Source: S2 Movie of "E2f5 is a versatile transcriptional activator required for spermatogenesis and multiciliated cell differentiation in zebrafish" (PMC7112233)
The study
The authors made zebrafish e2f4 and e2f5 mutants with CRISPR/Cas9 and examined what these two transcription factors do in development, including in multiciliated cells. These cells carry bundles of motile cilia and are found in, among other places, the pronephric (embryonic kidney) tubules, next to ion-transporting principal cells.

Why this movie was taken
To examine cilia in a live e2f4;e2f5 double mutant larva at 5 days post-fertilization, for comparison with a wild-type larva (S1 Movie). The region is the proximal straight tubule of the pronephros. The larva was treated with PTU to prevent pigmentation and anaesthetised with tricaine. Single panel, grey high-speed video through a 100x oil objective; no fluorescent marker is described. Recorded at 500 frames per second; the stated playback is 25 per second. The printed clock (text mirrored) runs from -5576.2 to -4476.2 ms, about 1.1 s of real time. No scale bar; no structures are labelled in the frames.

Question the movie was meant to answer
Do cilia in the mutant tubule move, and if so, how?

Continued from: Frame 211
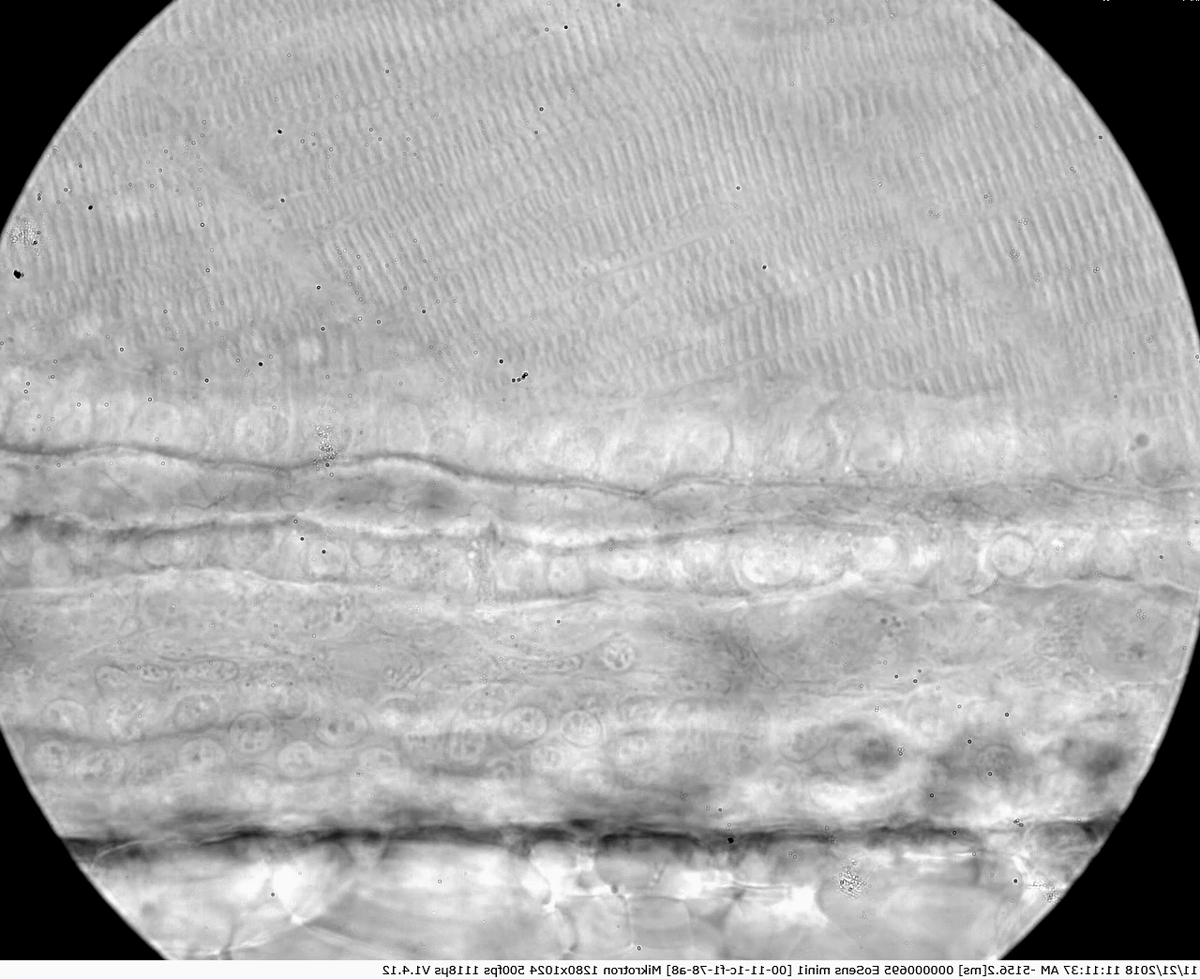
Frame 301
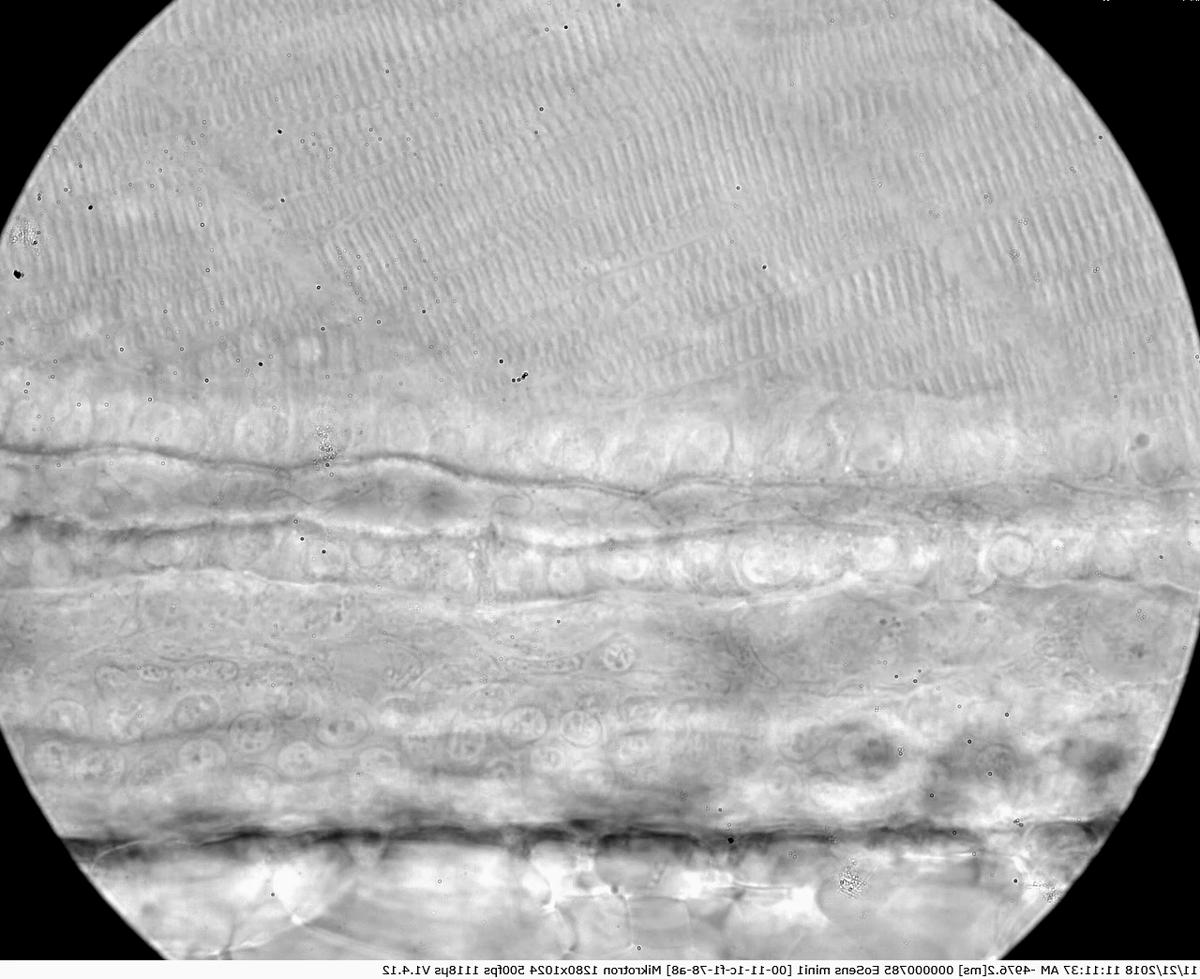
The mutant tubule remains in the same state, with its cilia still beating independently. In the last 60 ms, the filaments at the two dark patches run twice through a drawn-out trace, a wavy outline and a fainter curve, again about 30 ms per round. In the widest stretch, one cilium takes about 38 ms per beat while a close neighbour takes about 18 ms. Their beats therefore slide past each other continually, so these two cannot be in step. Each axoneme seems to set its own rate, and any coupling through the shared fluid is too weak to bring the two together.

The wavy outlines suggest more than one bend along a shaft, and dark points slide repeatedly from the wall-side end outward, as when bends travel from base to tip. Wild-type duct cilia are described as beating in a corkscrew-like wave (PMC1781496), and repeated fading from focus would fit a three-dimensional beat here, though one plane cannot show it. Lumen width is unchanged, and no tuft sweeps through this plane.

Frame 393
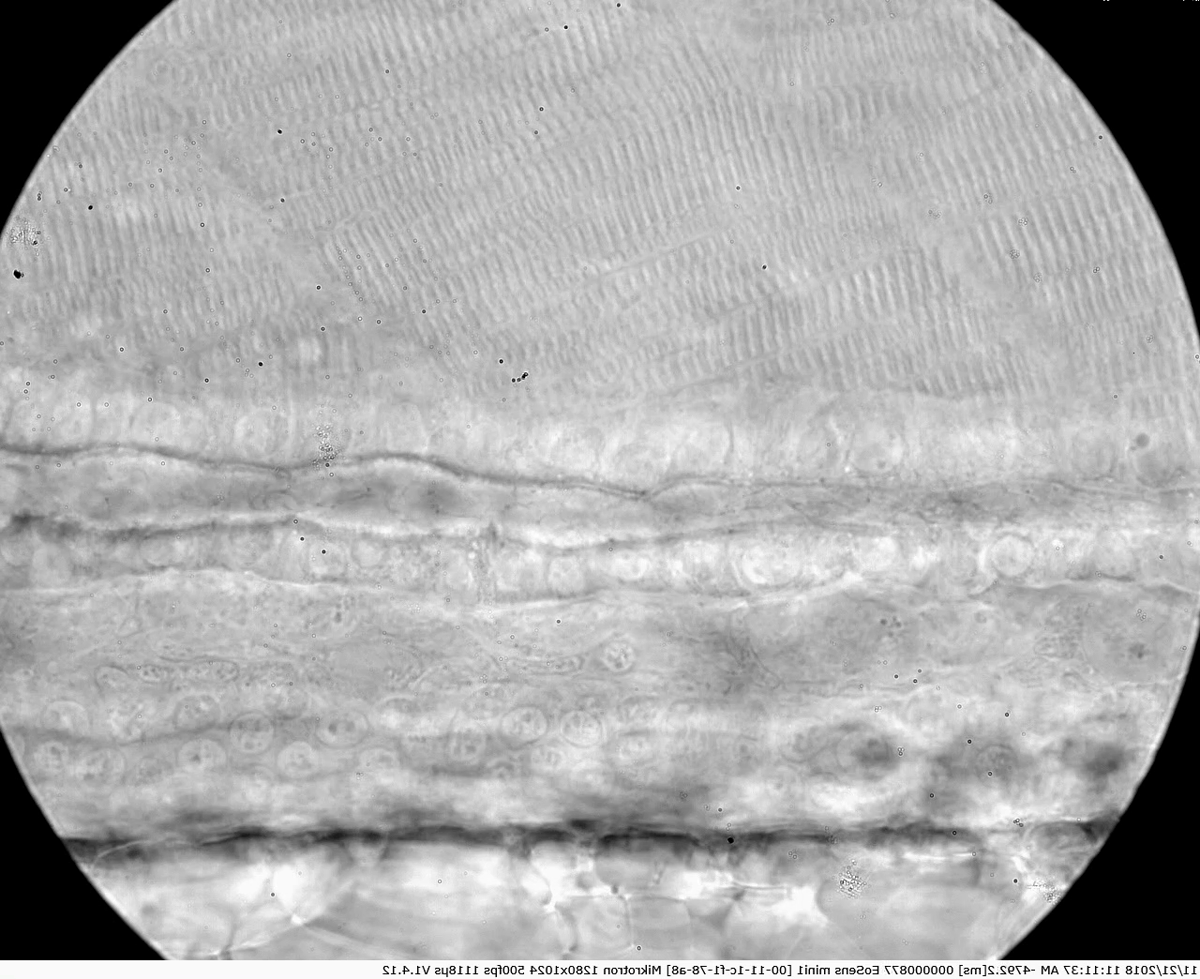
The mutant tubule stays in the same state. The cilium rooted beside the first dark patch keeps beating at about 33 per second through another 184 ms, about 26 cycles since the start, with no sign of slowing, and the faster cilia keep pace too. A short shaft beside the right-hand patch returns at nearly the same interval and with a nearly steady delay. Another cilium may therefore be coupled to the first through the fluid, although it could be a different part of the same shaft. Elsewhere the rates stay unequal, so this match is local.

Such regular return suggests that the control that alternates dynein activity around the axoneme is intact, not just the motors. Many bends run along the tubule in the same direction, from the wide stretch toward the narrow one, so some of the cilia's orientation along the tube seems to survive. Zebrafish gmnc mutants, which also lack multiciliated cells in these tubules, form kidney cysts (PMC11545745), so loss of bundles can matter for drainage. The lumen has not widened here, but less than a second is too short to judge whether these cilia drive enough fluid.

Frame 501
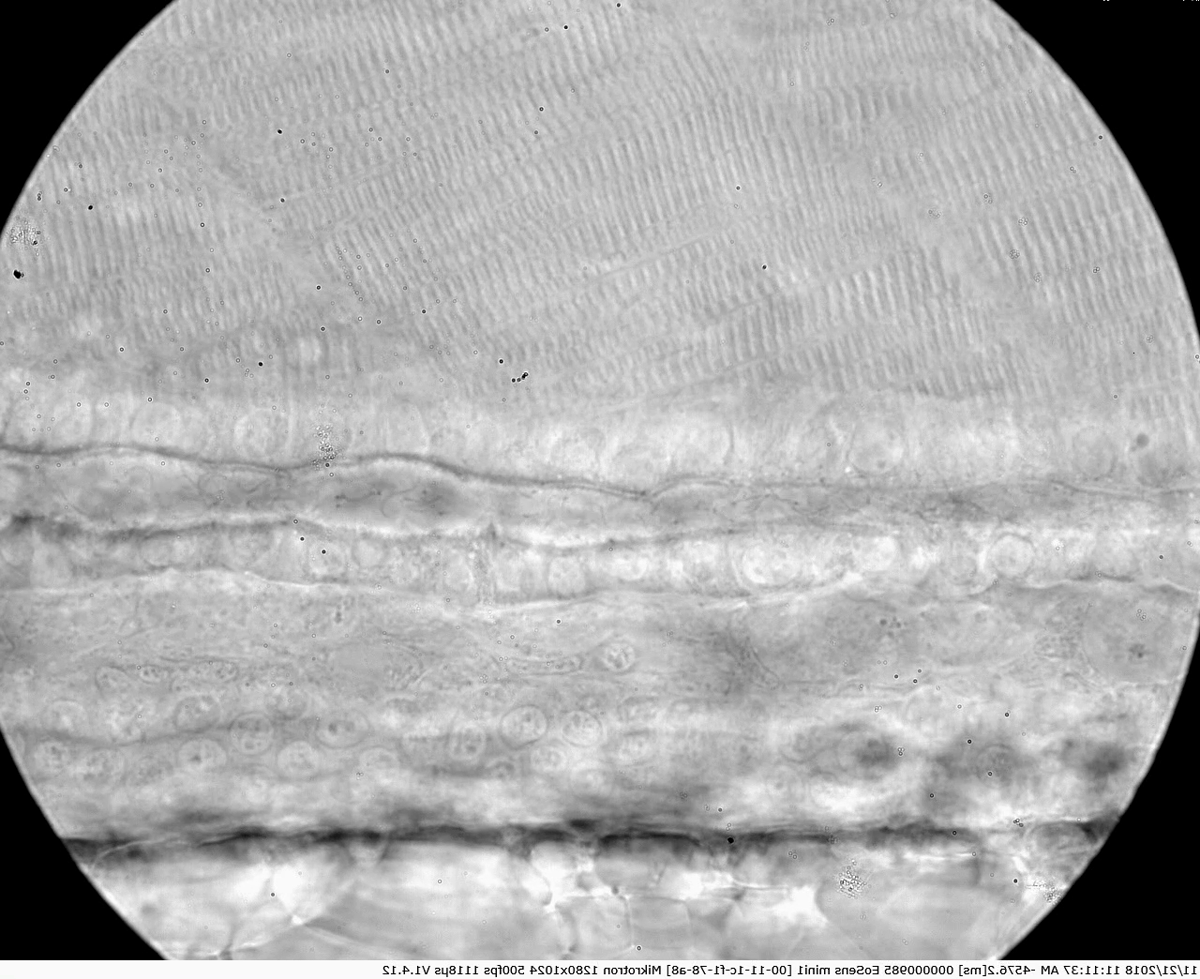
The mutant tubule is unchanged: its cilia have now been beating for a full second. Over that time the cilium rooted beside the first dark patch has made about 34 beats, the slow one at the widest end about 17 or fewer, and the fastest over 50. The cilia that stay in focus show no pause or clear slowing. Their regularity differs: one at the pinch varies from beat to beat, by roughly 32 to 40 ms in this interval, while the fast ones are steadier. Uneven beats could come from fluid pushed by neighbours in a crowded stretch or from the cilium itself. A fine curve also crosses the right-hand patch, which itself stays put, supporting the reading of that patch as out-of-focus wall rather than a beating tuft.

Such persistence implies stable axonemes and attachment, probably on basal bodies derived from existing mother centrioles, which would not need the amplification that E2F4 and E2F5 are thought to support. I still see only separate filaments, but one focal plane cannot exclude a tuft elsewhere in the tubule, and nothing carried in the lumen reveals whether this beating moves fluid.

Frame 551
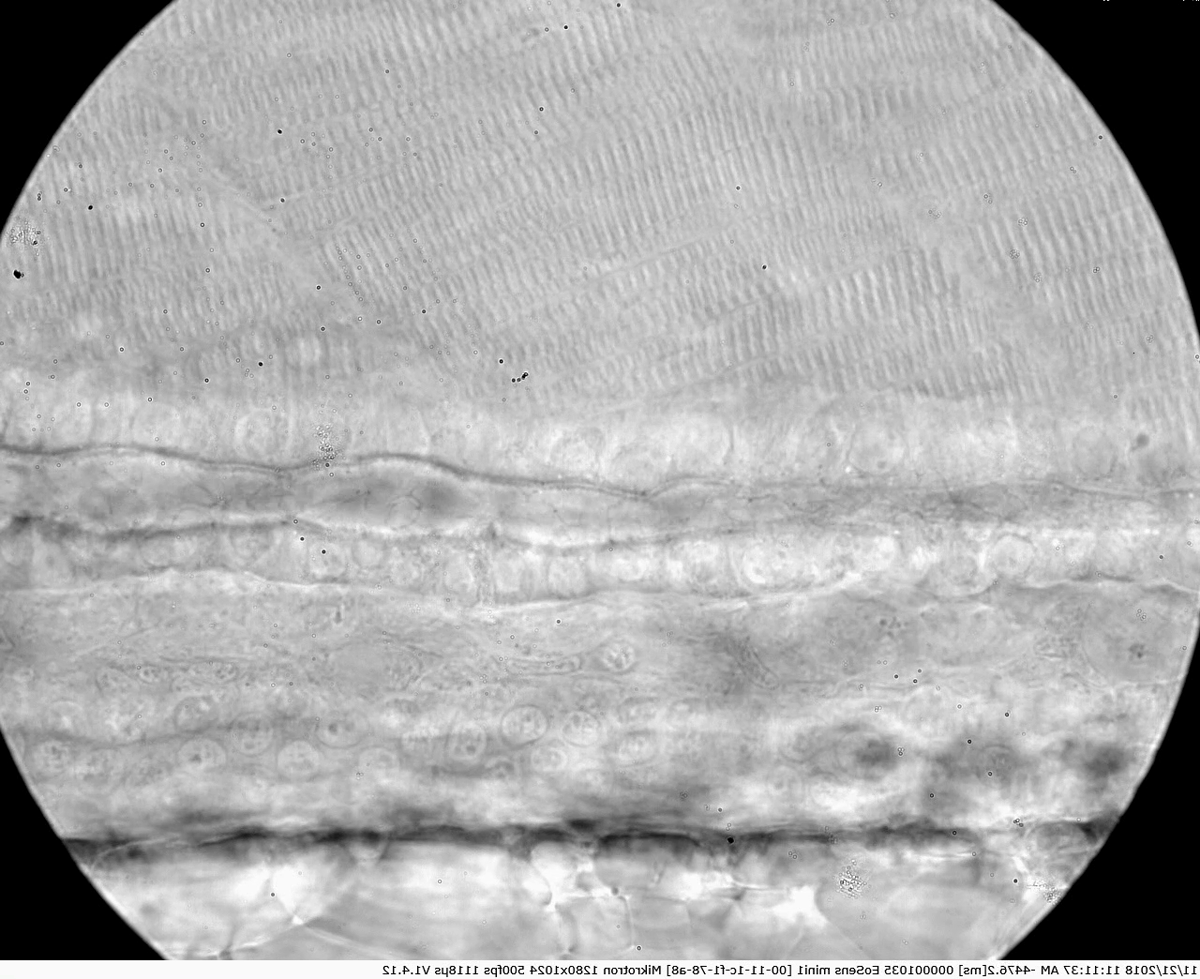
The mutant tubule ends the movie in the same state, its cilia still beating. Over the last 60 ms, the filaments at the two dark patches are drawn out along the lumen, curl into wavy and looped outlines, shorten into dark curves, and draw out again, twice, at about 30 ms per round. The looped phase involves at least two neighbouring cilia crossing, so I would not read a precise waveform from it.

The answer to the movie's question is therefore yes: cilia move, each with a rhythmic, travelling-bend motion, but at unequal rates from about 16 to 59 beats per second and without joining into one wave. Their dyneins and beat control probably work without E2f4 and E2f5, while the absence of any visible tuft fits a failure to multiply basal bodies. In the wild-type movie, by contrast, about six groups of cilia fill a slit-like lumen with thick waves, mostly at 40 to 60 beats per second and nearly all running one way. What the mutant has lost is therefore the grouping and common direction of the beat rather than motility. Cell type, tufts outside this plane, and fluid transport remain unresolved.

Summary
The pronephric tubule is an epithelial tube whose motile cilia help move filtrate. In this e2f4;e2f5 mutant, two rows of epithelial cells enclose an open lumen containing many separate, fine filaments, most likely single cilia. They move from the first frames, on both sides of the pinch. Several shafts pivot at fixed points on the walls, and bends run from there into the lumen, as dynein-driven bends travelling from base to tip would. By -5336 ms the rhythm is clear: filaments at the two dark patches repeat every 30 ms, about 34 beats per second, while others hold their own rates, from about 16 to 59. Cilia that stayed in focus kept beating to -4476 ms without clear slowing. Walls, nuclei and trunk muscle stayed nearly still, so the cilia, not the larva, were moving. In other work, Multicilin with E2F factors switches on basal-body amplification (PMC6098136); motility without visible tufts fits loss of that step while the beating machinery survives.

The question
Yes, cilia in the mutant tubule move, by rhythmic, travelling bends. The movie answers this clearly for movement and largely for its manner: each cilium beats at its own rate, and no group sweeps as a unit. In the wild-type movie, about six groups of cilia make thick waves, mostly at 40 to 60 beats per second and almost all travelling one way along a slit-like lumen. In the mutant the bends favour one direction only weakly, up to about three to one. The mutant has therefore lost grouping and coordination rather than motility. This agrees with published descriptions of the double mutant, which report only single cilia and uncoordinated movement in the pronephros (PMC11545745). The three-dimensional waveform stays uncertain because filaments leave focus and cross. Cell type, tufts outside this plane and fluid flow are unresolved.

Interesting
Close neighbours can differ twofold in rate: in the widest stretch one cilium beats about 26 times per second and another about 56. Near the dark patches, two moving shafts instead share about 34 and keep a nearly steady delay, perhaps through fluid coupling, or because they are parts of one cilium. I am confident of the unequal rates and unsure of the coupling. Labelling single cilia and their basal bodies would test it.

Many bends run along the tubule from the wide stretch toward the narrow one. The cells may orient their cilia by planar polarity, or flow and confinement may align them. I am fairly sure of the bias and unsure of the cause. Labelling basal feet, or blocking filtration while imaging, could separate these.

The lumen is uneven, falling from about six sarcomere lengths across (about 12 µm if a sarcomere is about 2 µm) to under half that beyond the pinch. In the wild-type movie, at similar scale, the cilia fill a slit only about a third as wide as the mutant's wide stretch. The mutant tubule may be dilated because single cilia drain it poorly, or the two animals may have been filmed at different levels or focal planes. My confidence is low to moderate with one larva of each; z-stacks with a membrane marker, and timed clearance of injected fluorescent dextran in mutants and siblings, would test it.

